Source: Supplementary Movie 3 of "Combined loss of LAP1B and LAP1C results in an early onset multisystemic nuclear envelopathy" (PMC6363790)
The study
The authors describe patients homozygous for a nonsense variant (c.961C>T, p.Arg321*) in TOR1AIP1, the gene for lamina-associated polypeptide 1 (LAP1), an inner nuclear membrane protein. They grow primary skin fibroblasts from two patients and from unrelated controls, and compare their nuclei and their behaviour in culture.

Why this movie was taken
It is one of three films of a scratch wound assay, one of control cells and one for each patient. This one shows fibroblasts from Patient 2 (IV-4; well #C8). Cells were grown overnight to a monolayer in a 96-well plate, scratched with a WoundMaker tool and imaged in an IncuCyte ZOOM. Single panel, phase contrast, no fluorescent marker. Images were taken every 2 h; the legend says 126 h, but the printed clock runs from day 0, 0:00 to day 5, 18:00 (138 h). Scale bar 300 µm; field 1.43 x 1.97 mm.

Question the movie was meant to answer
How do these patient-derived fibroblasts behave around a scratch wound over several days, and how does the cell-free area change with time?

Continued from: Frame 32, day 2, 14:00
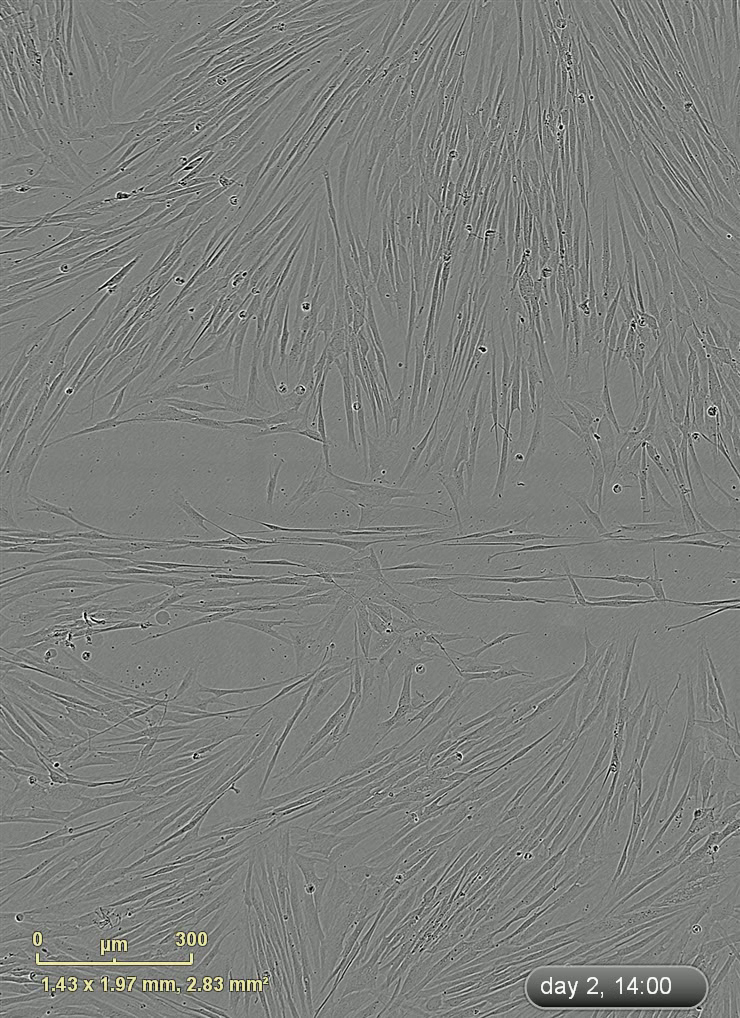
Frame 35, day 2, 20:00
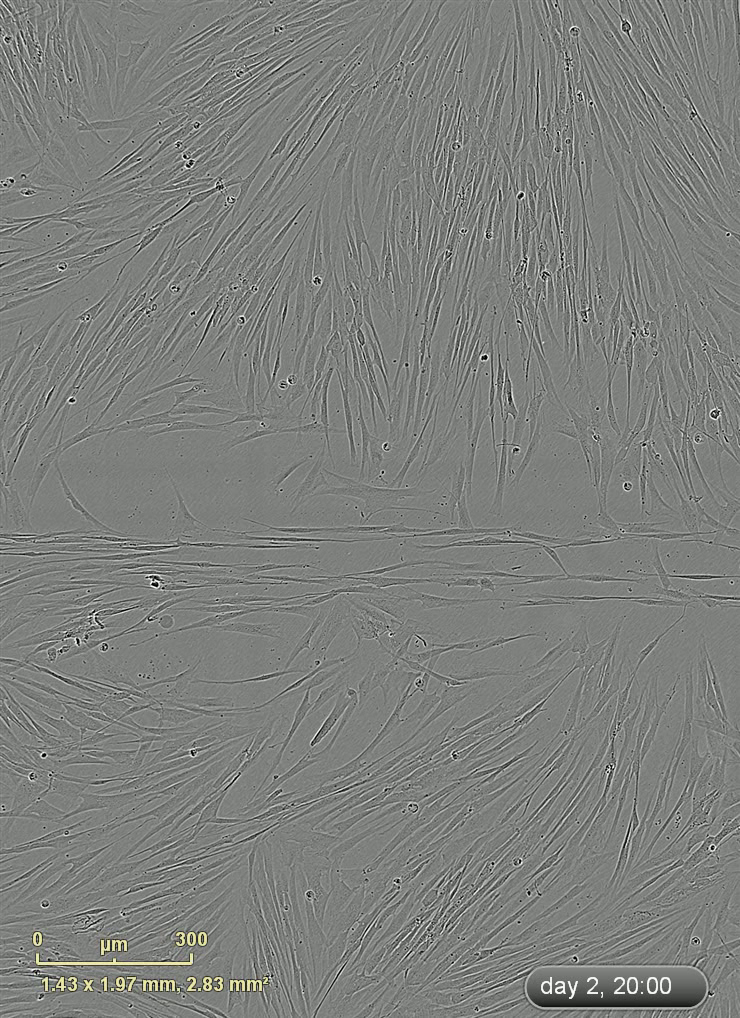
The fibroblasts are narrowing the remaining pockets mainly by bridging their ends, as border cells and file cells reach toward each other. At the outer end of the arc's pocket, a file cell lengthens obliquely until it nearly meets the border stream. On the other side, a slender process runs from the end of a file toward the border's peak. A refractile pair sits at its file end at 16:00; by 18:00 spread cells replace the pair and a dark spindle has moved out along the process to meet the peak, and by 20:00 its body lies beside the peak while its tail still touches the file. This is probably a division followed by migration of one daughter across the pocket. A spindle beside that file elongates by several tens of µm.

The arc's inner end remains tied to its border spindle until about 18:00. By 20:00 they appear separate, and the end cell slants into the pocket, consistent with released adhesion followed by repolarisation. The lone cell ahead moves sideways by about 40 µm, so the pocket's middle stays open.

A refractile pair in one file at 20:00 is a possible new mitosis. Two round bodies behind the arc, however, persist for all 6 h, too long for normal mitosis; they are probably dead or loosely attached cells, so rounding alone overcounts divisions.

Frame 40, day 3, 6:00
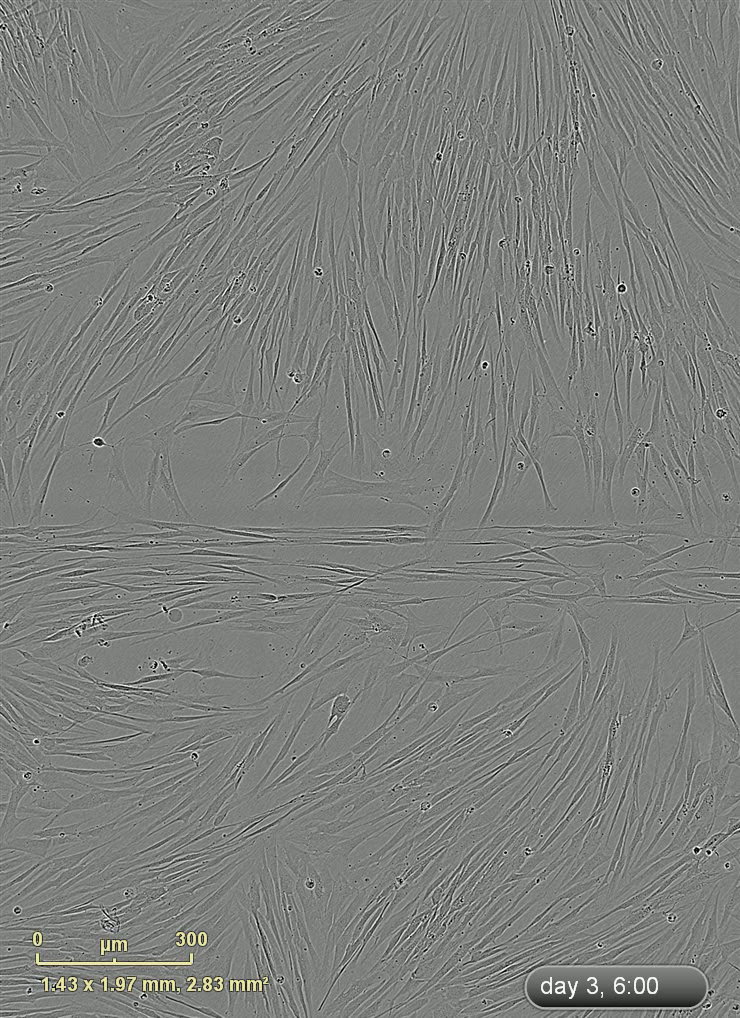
The fibroblasts are finally breaking up the arc. Its cells slip apart and several swing from lying along the border to pointing into the pocket, with some tips now near or touching the outermost file. This fits end adhesions releasing under actomyosin tension, followed by repolarisation. A shorter chain of the arc still holds at 04:00, and by 06:00 a dense, rounded cell on a thin tail sits at one end, perhaps entering mitosis. Farther along, a border cell reaches the file by about 04:00, so the pocket is being divided into smaller gaps.

Oblique cells increasingly bridge the files. The pocket beside the clump stays open. Between the clump-side border and the files, a broad, multi-pointed cell gives way to a refractile pair at 02:00 and to elongated cells by 04:00 that bridge border and file, a likely division.

The refractile pair in the file is gone by 22:00, and two beaded refractile groups behind the arc at 02:00 flatten away by 04:00, so divisions probably continue. The two round bodies behind the arc persist, strengthening the reading that they are dead or loosely attached. On the clump-side border, another cell contracts into a granular, part-rounded body at 02:00 and is still so at 06:00; arrest in mitosis, stress or strong contraction are all possible.

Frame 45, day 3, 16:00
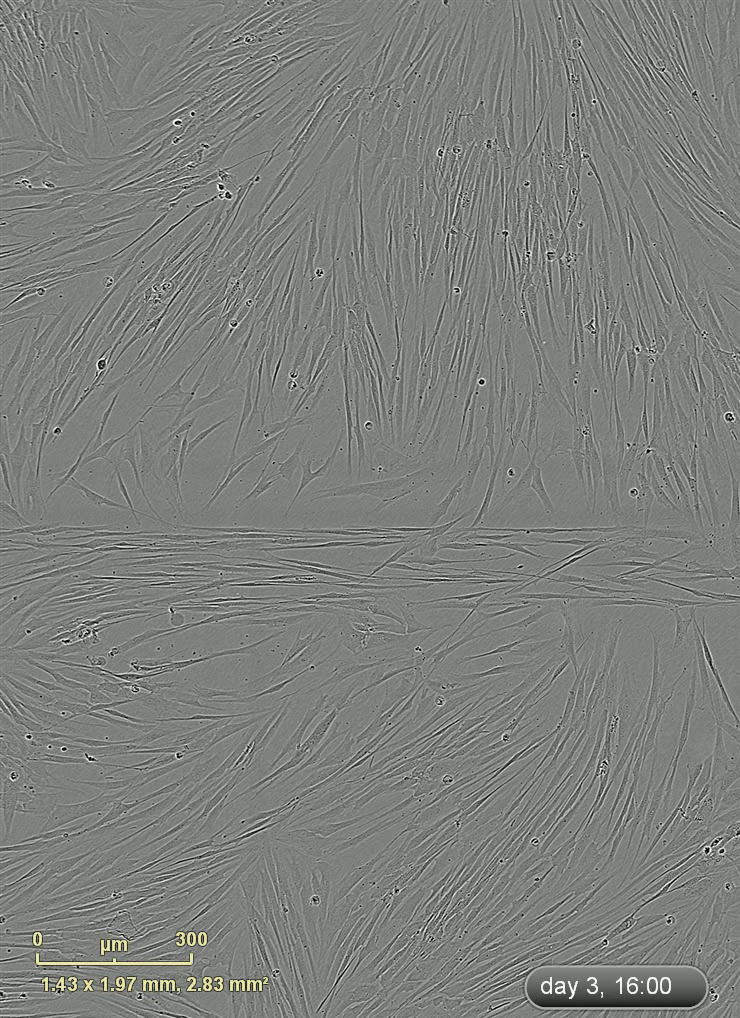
The fibroblasts are completing the arc's break-up, turning its pocket into narrow slits. Its remaining cells slip apart and by 10:00–12:00 have become separate oblique spindles facing the wound, as expected if loss of the shared end adhesions frees each cell to repolarise. Many tips now lie within a few tens of µm of the outermost file. One broad cell still lies parallel to that file, beside a wider slit.

Division probably keeps feeding the network. The dense cell on a thin tail has gone by 08:00, with slender cells there later, and refractile cells or pairs appear at different places along the outermost file at 08:00, 10:00 and 14:00, each gone in the next frame. The part-rounded cell on the clump-side border behaves differently: it stays compact until 10:00, about 8 h in all, then lengthens into one spindle by 12:00 with no visible pair. This is slow for an ordinary mitosis, so delayed or failed division, or simple contraction, is more likely.

Border cells mostly stop at the file or cross it only locally, so cells running across and along the wound meet nearly at right angles, perhaps because crowded, aligned fibroblasts resist reorientation. The clump-side pocket shrinks but stays partly open. The two round bodies behind the former arc still persist, so they are not mitoses.

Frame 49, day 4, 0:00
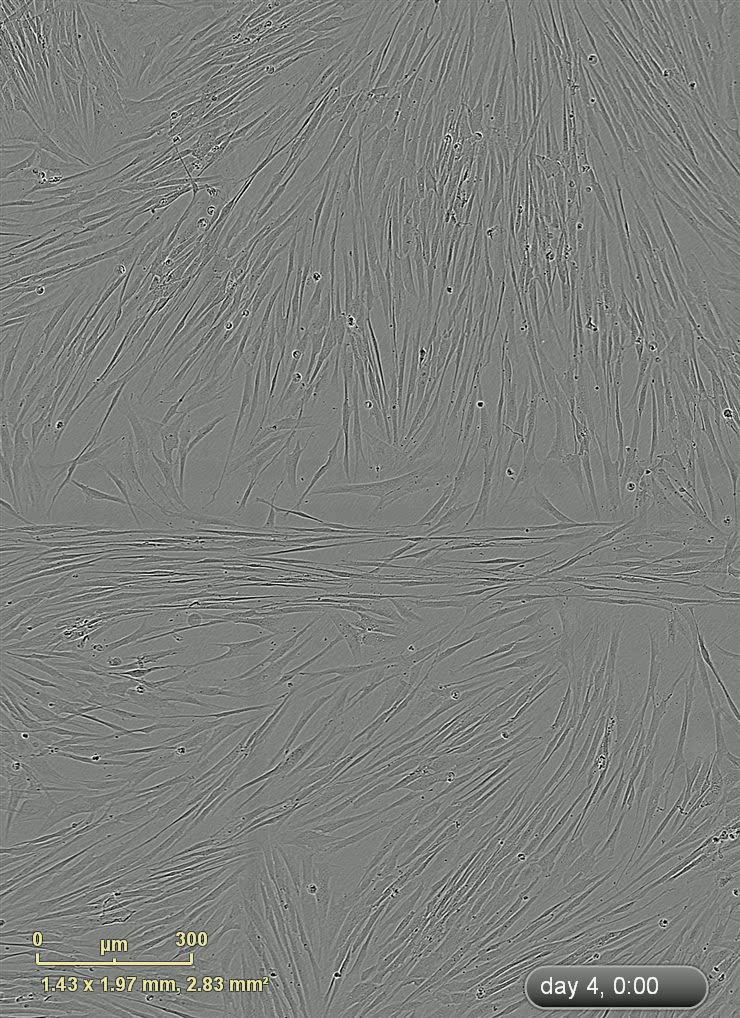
The fibroblasts are now remodelling a largely settled layer, with division and local turning filling the last slits rather than any front advancing. In the former arc's pocket, a star-shaped cell disappears as a refractile pair forms beside its position at 18:00. Spread cells replace the pair by 20:00, and by midnight one spindle slants onto the outermost file. This is probably a mitosis whose daughters quickly re-gripped the substrate.

Farther along, a broad, multi-pointed cell lengthens and bends until its process lies against the file, perhaps aligning by contact. The broad cell parallel to the file barely moves, so its slit persists, as does part of the clump-side pocket.

Deeper in the monolayer, a dense cell on a thin tail at 18:00 is followed by a slender cell, another probable mitosis. A dark body nearby instead persists from 18:00 to midnight, suggesting death or debris. The two older round bodies now drift apart without spreading, supporting loose attachment.

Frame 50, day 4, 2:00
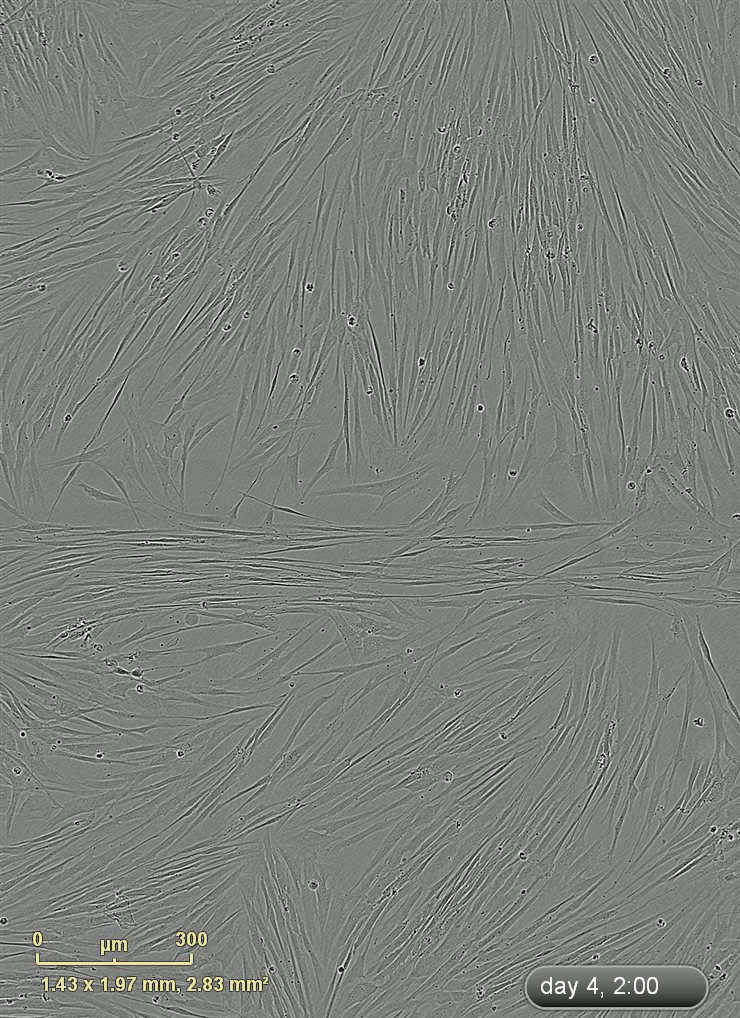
The patient's fibroblasts are now close to a steady state. Cells along the wound files and cells across them keep their orientations, and no front advances in these 2 h. The slit beside the broad, file-parallel cell remains, consistent with crowded, aligned neighbours limiting reorientation.

Small-scale activity continues. In the clump-side pocket, one fibroblast lengthens into a straighter spindle and its body shifts by a few tens of µm, probably through renewed protrusion and adhesion. This mainly redistributes cover within the pocket. Nearby, a dense spindle is replaced by two compact dark bodies side by side; this could be a division, but contraction or early death would look similar until re-spreading is seen. New refractile bodies deeper in both monolayers are equally ambiguous.

The two round bodies behind the former arc and the dark body nearby still do not spread, supporting dead or loosely attached material. The movie therefore still shows motile cells, but little further closure.

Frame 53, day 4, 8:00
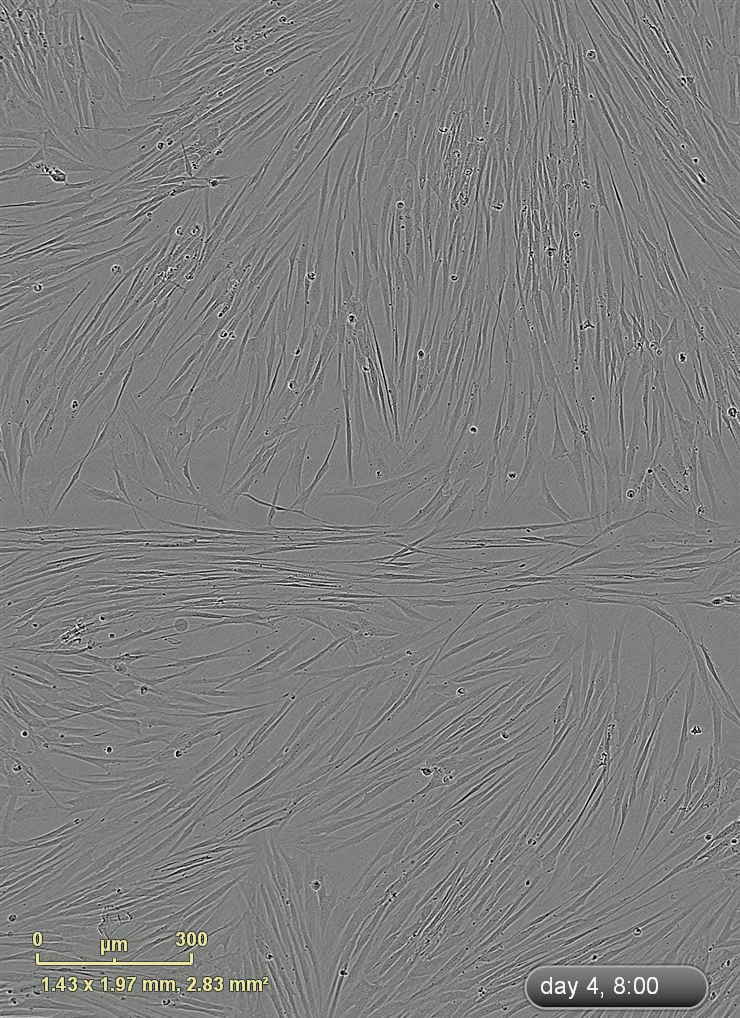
The patient's fibroblasts remain in a near-steady layer, and cell turnover is now easier to see than wound closure. The broad cell parallel to the outermost file and its adjoining slit persist, while the files and border streams keep their crossed orientations. Cells still shift locally, but no front advances. Crowding and alignment probably limit any further turning.

Division probably continues. The two compact dark bodies near the clump are gone by 04:00 and spread cells occupy that area, which favours the division reading, although a small rounded remnant stays. Between the former arc and the outermost file, a refractile body appears at 06:00 beside the broad cell. By 08:00 slender oblique cells lie there, as expected if daughters quickly re-grip the substrate. A dense pair at the far end of the files at 08:00 is too new to judge.

Deep in the clump-side monolayer, refractile material instead persists from 04:00 to 08:00 without clear re-spreading, so death or detachment is as likely there as division.

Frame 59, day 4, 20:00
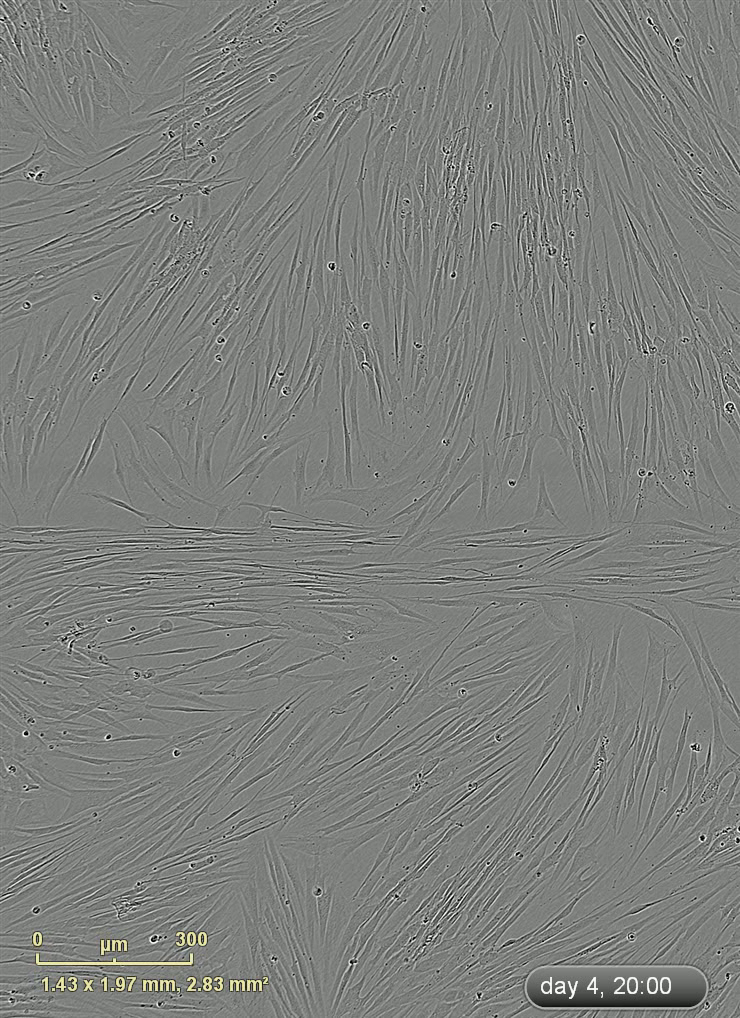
The patient's fibroblasts hold a near-steady layer for another 12 h: the file cells and border streams keep their crossed orientations, and small slits remain beside the outermost file. Crowding and alignment probably still restrict turning, although cells continue to shift and change shape locally. Just behind the former arc, thin, dense spindles become flatter and less distinct, consistent with adhesion and spreading among their neighbours.

The dense pair at the far end of the files is gone by 10:00, with slender cells there later, so division is likely. Many other round bodies last the full 12 h. Two behind the former arc, probably those that had drifted apart, come from about 65 to 35 µm apart without spreading, as loosely attached or dead cells would if carried by moving neighbours. Farther back, a dense refractile body persists from 14:00 to 20:00, too long for a typical mitosis, so arrest, death or successive divisions remain possible.

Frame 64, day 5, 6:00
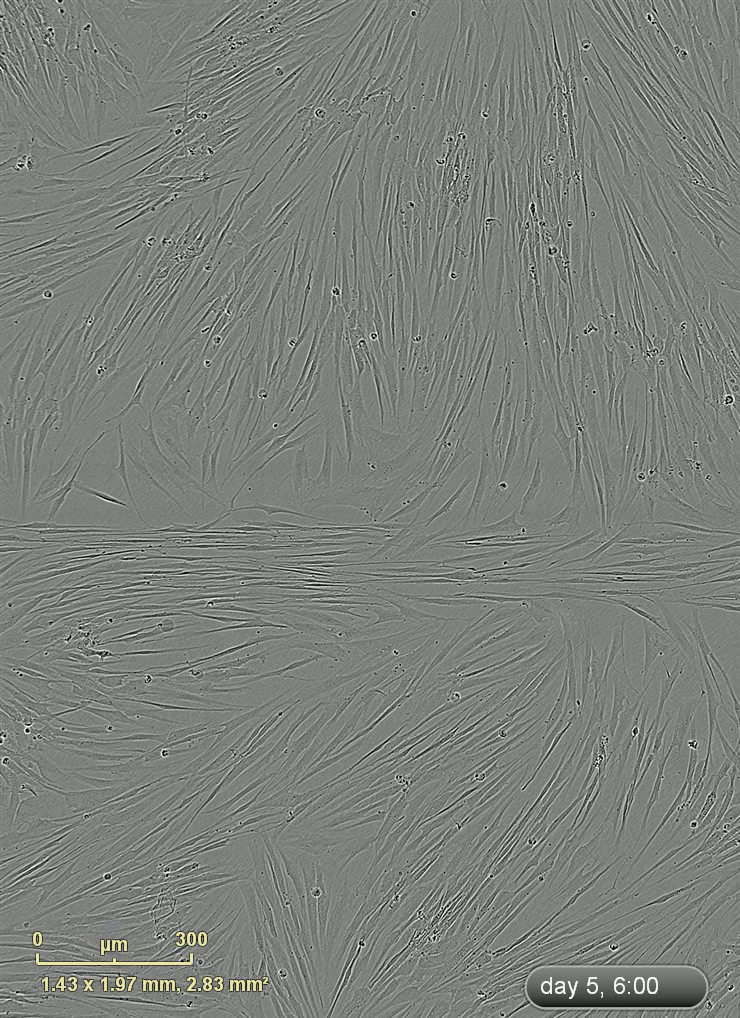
The patient's fibroblasts are keeping a near-steady layer in which cells still move but no front advances. The crossed file and border streams persist, as do small slits beside the outermost file.

Passive round bodies hint at this hidden traffic. The close pair behind the former arc separates from about 35 to 115 µm over 10 h without spreading, one body moving toward the wound and the other away. A third shifts about 50 µm toward the wound, mostly after 02:00. If these are loosely attached or dead cells, neighbours probably carry them while gliding both ways along their shared axis. Such two-way sliding, known in crowded aligned fibroblasts, yields no net closure.

Division probably continues at the thin former border. One spindle near the outermost file becomes dense, rounds by 00:00 and is gone by 02:00, with spread cells in its place, though cleavage itself is missed. The crowded layer therefore retains motility and probably some proliferation.

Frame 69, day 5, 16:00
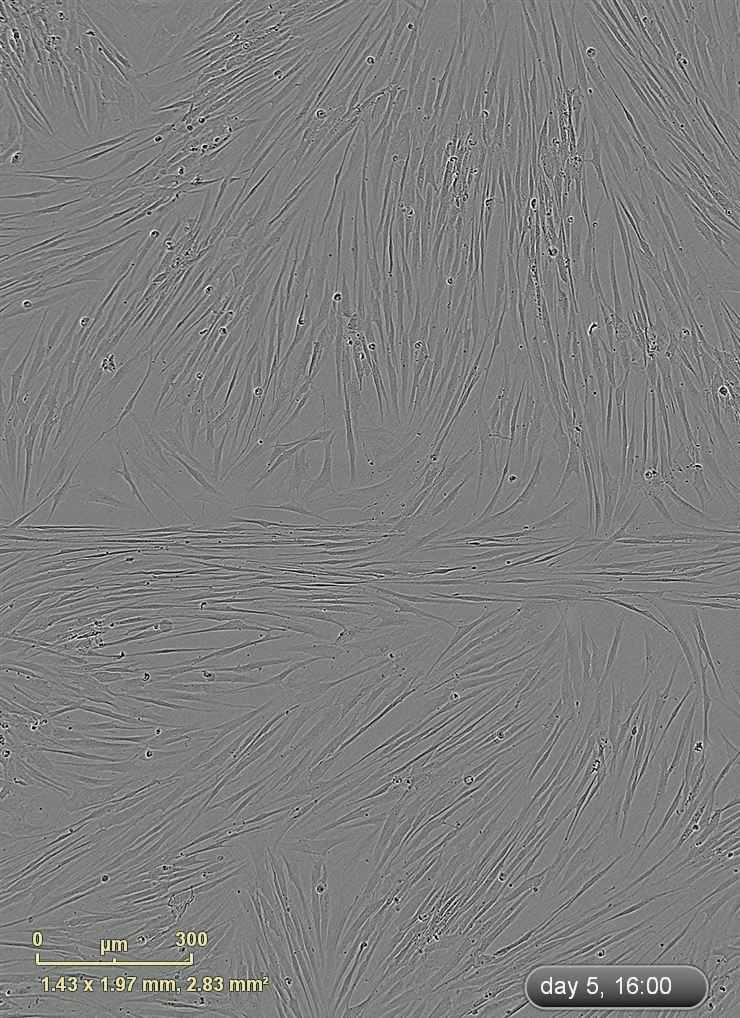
The patient's fibroblasts still hold the near-steady layer. The crossed file and border streams and the small slits beside the outermost file remain, so another 10 h of activity brings little further closure.

Division probably continues in the wound itself. A rounded, refractile cell appears within the central files at 10:00, and a compact pair appears at the outermost file at 12:00. Each is gone by the next frame, leaving slender spindles nearby, as expected if daughters re-grip quickly; cleavage itself is missed. Near the former arc, oblique border cells broaden into multi-pointed shapes and turn locally, while a dense spindle beside the files flattens, consistent with renewed adhesion and spreading.

Two persistent round bodies deeper behind the arc move about 60 µm toward the wound by 12:00–14:00, then roughly 40 µm back by 16:00. If neighbours carry them, this reversal further supports two-way sliding along the cells' shared axis, which keeps cells moving without net advance.

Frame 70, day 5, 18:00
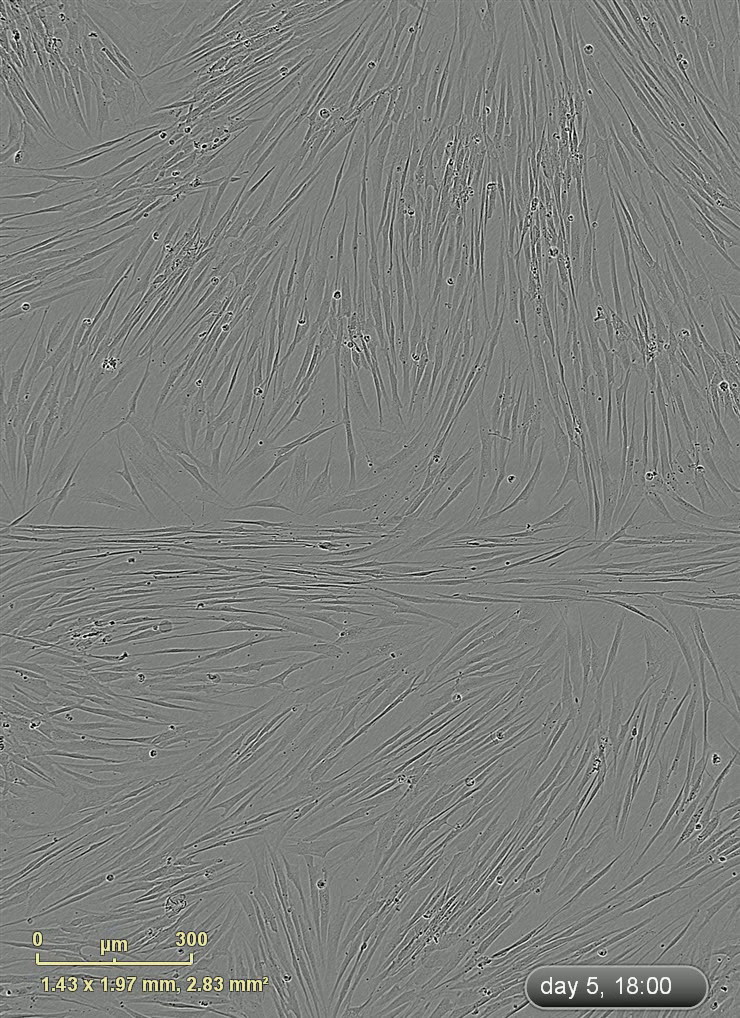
The patient's fibroblasts end the film as a crowded, motile layer that has filled most of the wound without restoring one continuous alignment. File cells still run along the wound, border streams meet them at an angle, and small slits remain beside the outermost file.

In these last 2 h, an oblique cell near the former arc thins and lengthens by roughly 35 µm until its tip meets a spindle running toward the wound, consistent with continued protrusion and adhesion. A compact, refractile body appears in the outermost file, a possible mitosis that cannot be confirmed because the film stops here. The refractile clusters deep in the monolayer persist, so they more likely mark debris, stressed or dying cells than division.

Across the film, these cells re-spread, migrate and probably divide. About half the gap is covered by early on day 1 and about nine-tenths by day 4, through individuals and files rather than advancing fronts; crowding probably limits the rest. The control film's well keeps pace through the first day but then closes faster, with cells oriented across rather than along its wound centre. One well per donor cannot show whether LAP1 loss causes that difference.

